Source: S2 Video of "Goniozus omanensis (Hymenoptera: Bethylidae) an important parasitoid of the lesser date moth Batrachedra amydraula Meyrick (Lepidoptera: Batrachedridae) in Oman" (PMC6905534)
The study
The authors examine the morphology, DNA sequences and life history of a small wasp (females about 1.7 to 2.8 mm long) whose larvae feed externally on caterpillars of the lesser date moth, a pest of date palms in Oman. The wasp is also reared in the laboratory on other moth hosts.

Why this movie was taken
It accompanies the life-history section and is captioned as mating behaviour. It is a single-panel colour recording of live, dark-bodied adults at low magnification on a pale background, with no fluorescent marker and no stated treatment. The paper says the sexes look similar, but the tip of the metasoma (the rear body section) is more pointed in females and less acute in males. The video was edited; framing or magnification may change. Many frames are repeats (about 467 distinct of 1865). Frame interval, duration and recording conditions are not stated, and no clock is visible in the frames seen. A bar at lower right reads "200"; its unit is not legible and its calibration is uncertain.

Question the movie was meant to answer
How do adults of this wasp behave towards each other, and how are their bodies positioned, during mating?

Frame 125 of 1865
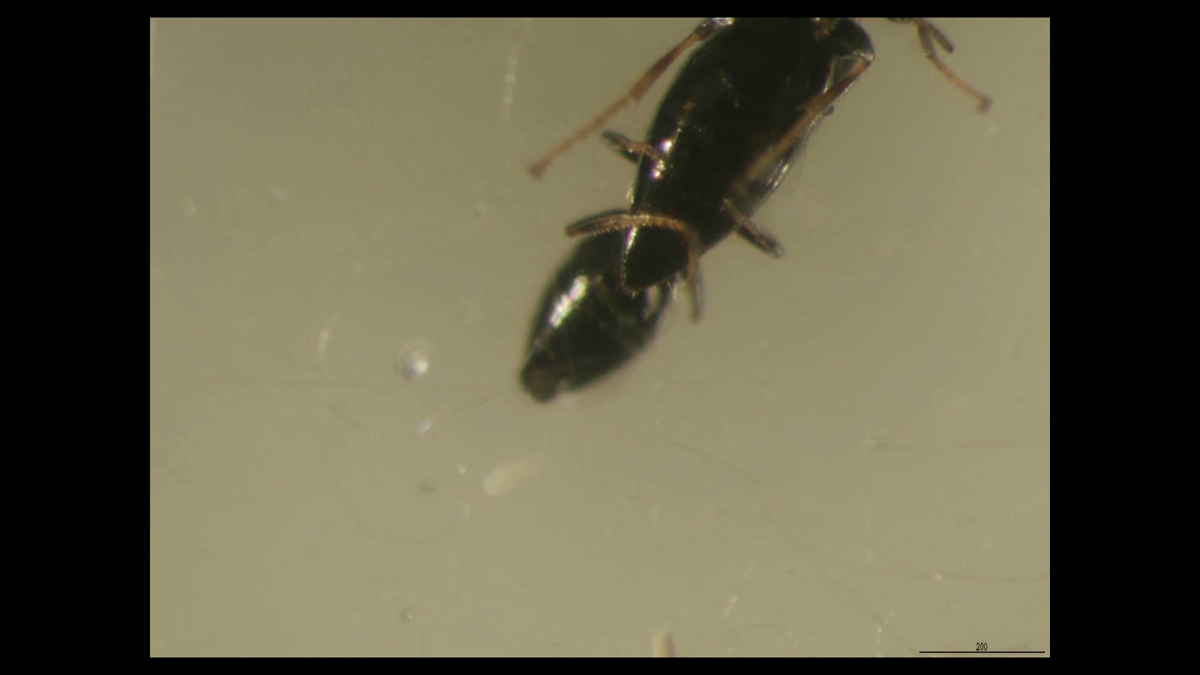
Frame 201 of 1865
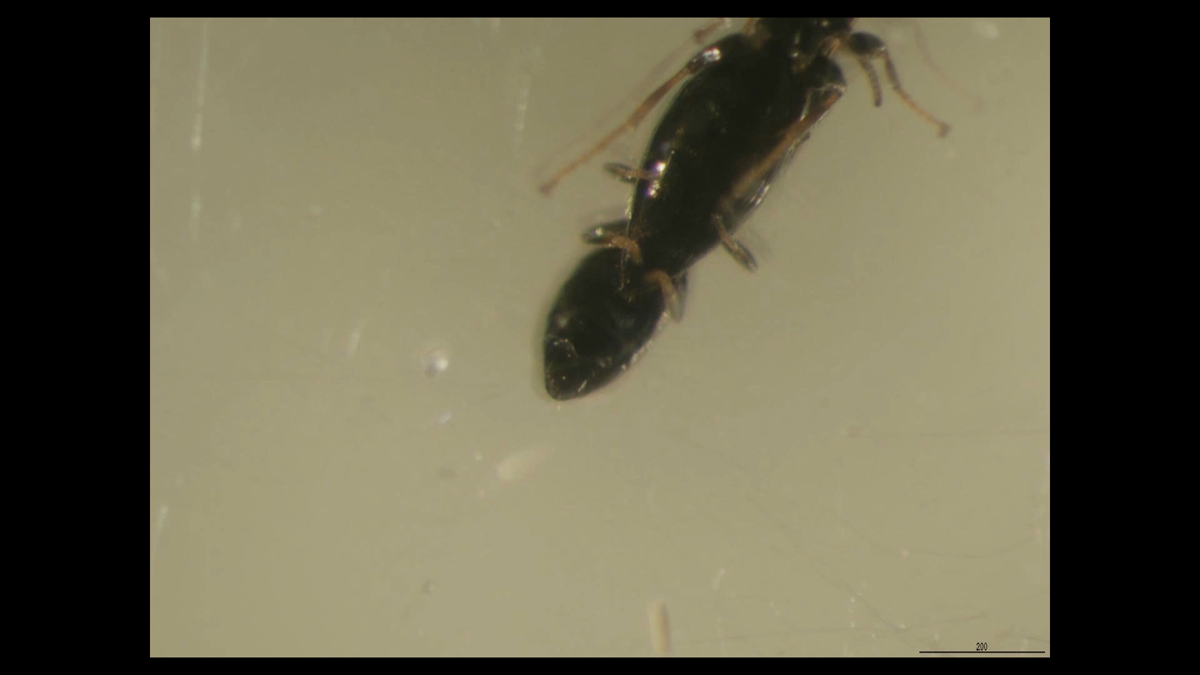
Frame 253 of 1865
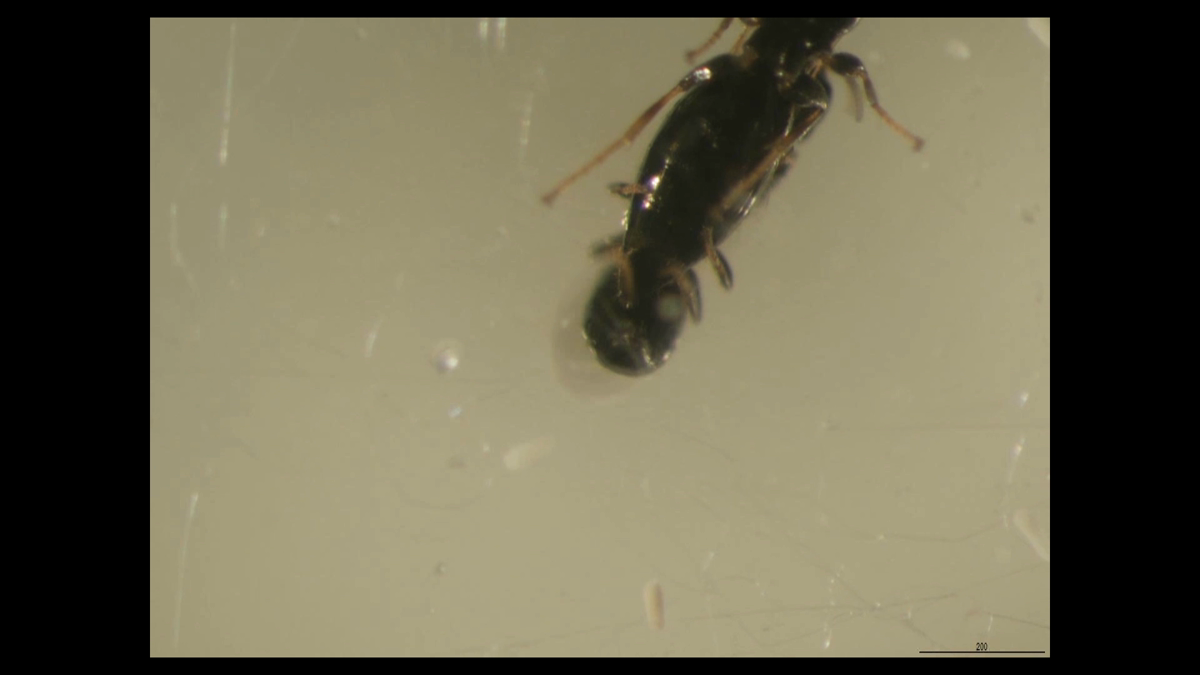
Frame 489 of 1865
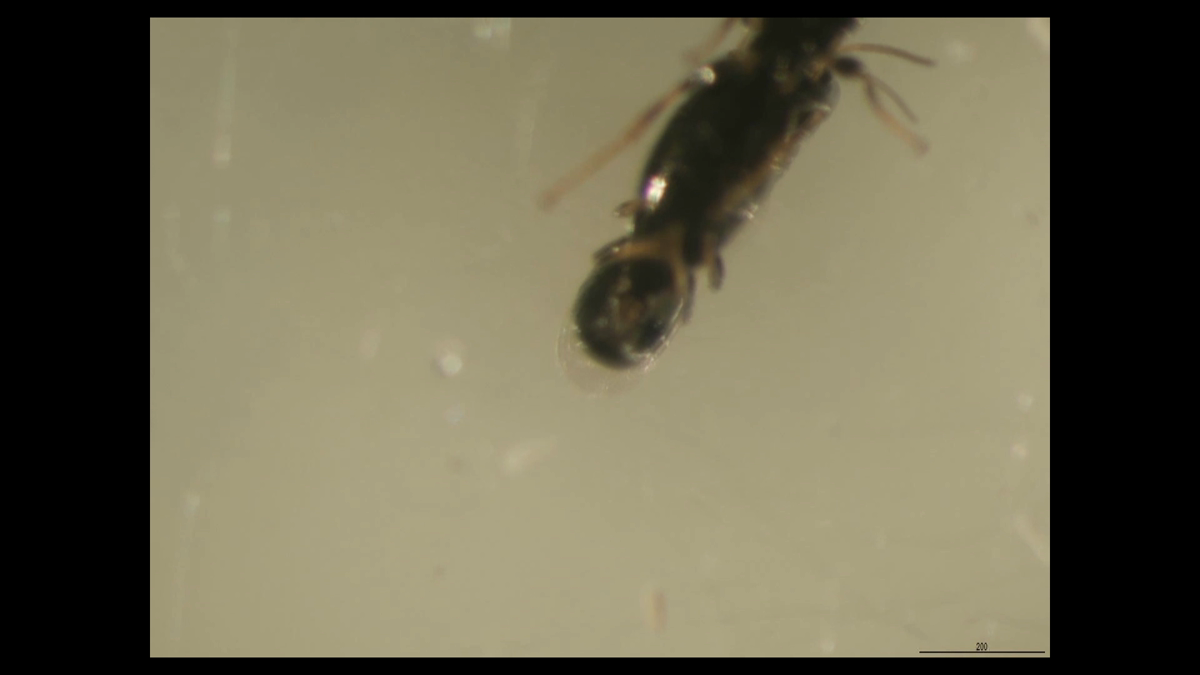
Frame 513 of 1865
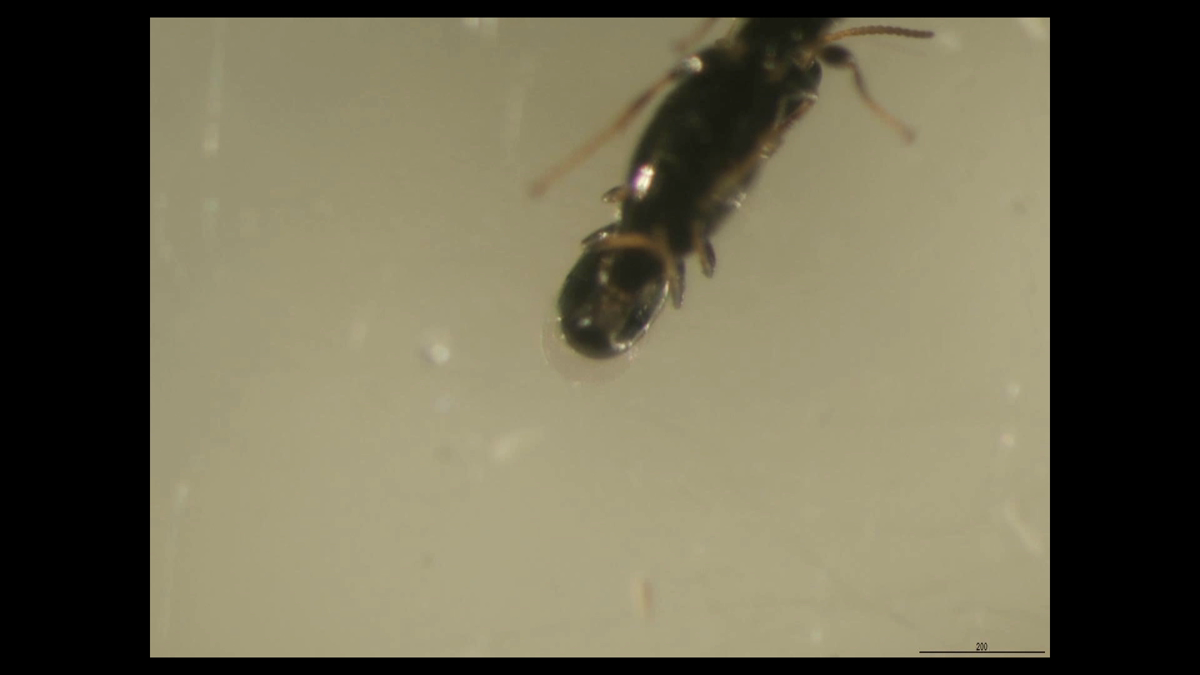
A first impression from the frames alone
Focus shift suggests the pair stands on the camera side, so the view is of the partner's underside with the clasper on its back. When the focus moves at about frame 320, the bodies blur. The partner's planted foot and fine pale lines resembling the surface scratches are sharper, and some of those lines run in front of the dark curled metasoma. If they are scratches, the surface lies between the camera and the wasps and the partner's feet stand on it. The camera would then see the partner's ventral side, with the clasper's legs wrapping round from above and its genital end curling under the partner's tip. This would settle the orientation the summary left open and fit the genital end being visible inside the bend at 427-533. The overlay and focus are seen; the geometry is inferred.

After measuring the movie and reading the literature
Mating wasps filmed through the surface they stand on
In this one filmed pair, scratches on the surface the wasps stand on pass in front of their bodies, so the video probably shows the lower wasp's belly, with its mate behind it on its back and curling its rear end round towards the camera.

The question is which side of the mating pair the camera sees. Two things could not be tested: there is no depth stack, and no structure was resolved that proves the belly side or the sex. All counts come from one pair.

Between frames 313 and 413 the focus leaves the bodies and settles on a nearby plane. Scratches, a white surface spot and the lower wasp's outstretched hind feet become crisp together, and thin pale lines appear across the black, curled metasoma of the clasping wasp. The diagonal line stays with the background in 27 of 28 frames. Where the metasoma had shifted by more than 3 px, 18 frames, the line kept to the background in 17 and to the metasoma in none. A leg on the wasp, tracked with the same filter, kept to the background in 6 of 18. The lines are therefore marks on the surface, in front of the wasp. Not every measure helped: the arc tracked poorly at first, comparison of registered stacks was undecided, and the marks were not recovered in later frames.

Sharpness puts the feet on that surface: spot and feet rise and fall together (r about 0.95), the partner's body does not (0.11). The pair stands on the camera-side wall, either a dish floor seen from below or a lid seen from above.

The rest is inferred from anatomy. Leg bases and thick hind femora of the partner appear on the near side of its waist, with wing-like membrane and a blurred second body behind, as a ventral view should show when compared with Figs 1 and 6. Focus did not separate the membrane from the body, so this is weaker. The clasper's legs cross the near face of the partner's metasoma, and its own metasoma bends back under the partner's tip with a brown structure in the bend. Once, at 853-889, it straightens with the end protruding while still mounted. The simplest reading is a male on the female's back. Repeated bending cannot be claimed, because the film is edited with dissolves at the other changes.

The first reader's observation holds and its geometry is well supported. The source paper gives no posture in the passages read. Male mounting is ordinary in parasitoid wasps (established knowledge); the nearest opened account, of Anastatus japonicus, adds a turn to end-to-end linkage not seen here. No open account of Goniozus posture was found, but older papers lie outside the searchable collection. The gain is modest: it tells a viewer how to read the film.

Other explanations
(a) Lines are setae or silk on the wasp: against, they follow the metasoma in 0 of 18 informative frames and extend onto bare background; about 2%.
(b) Scratches lie behind and are seen by reflection: against, thin sharp lines continue across black cuticle while the body is blurred; about 2%.
(c) Scratches are on a separate near glass and the wasps stand on a farther floor: against, feet sharpen with the marks (r about 0.95) and bodies do not; a very thin chamber is not excluded; about 4%.
(d) Partner is dorsal or tilted to the camera, clasper beneath it: against, leg bases on the near side; the body is black and poorly resolved, so about 10%.
(e) Editing overlay: the film does contain cross-dissolves (ghosted frames 89, 229, 241), but the lines come and go with focus and move with the field over 309-417; about 1%.

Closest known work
Nearest in posture: PMC12511552 (opened by keyword), Anastatus japonicus, a eupelmid wasp: the male mounts, then turns 180 degrees for end-to-end genital linkage. Same: mounting by the male. Differs: family, and no turn seen here. Nearest in genus: PMC4206244 (opened by keyword), Goniozus nephantidis and G. legneri: reports sibling mating; no posture in the passages returned. PMC3522655 (opened by keyword): Sclerodermus harmandi, sibling mating only. PMC6469416 (opened by keyword): no match. PMC6905534: same film, no posture stated. Eight searches returned no paper on bethylid copulation posture as judged by titles and openings. What is left as new: a reading of the viewing side and posture in one pair of G. omanensis. Male mounting with the tip bent under the female's is general in parasitoid wasps (established knowledge, not tested here).

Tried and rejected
Pale disc near the tip as a residue on the near surface: the circle fit locked on the body outline and gave no ring signal; unexplained. Predicting the scratch arc at frames 1041 and 1845: registration 0.72 and 0.60, no ridge; the frame 393 control gave only a weak ridge, so the test is insensitive. Background- against body-registered stacks: no discrimination. Repeated bending and straightening, claimed in my first version, is withdrawn: the straight-to-curled change at 217-253 falls across ghosted, dissolving frames (229, 241), and the change at 105-121 coincides with large frame-to-frame jumps. Only the straightening at 853-889 is free of a visible splice (1 event). The sign of the focus movement cannot be read from the film alone; it rests on the occlusion.

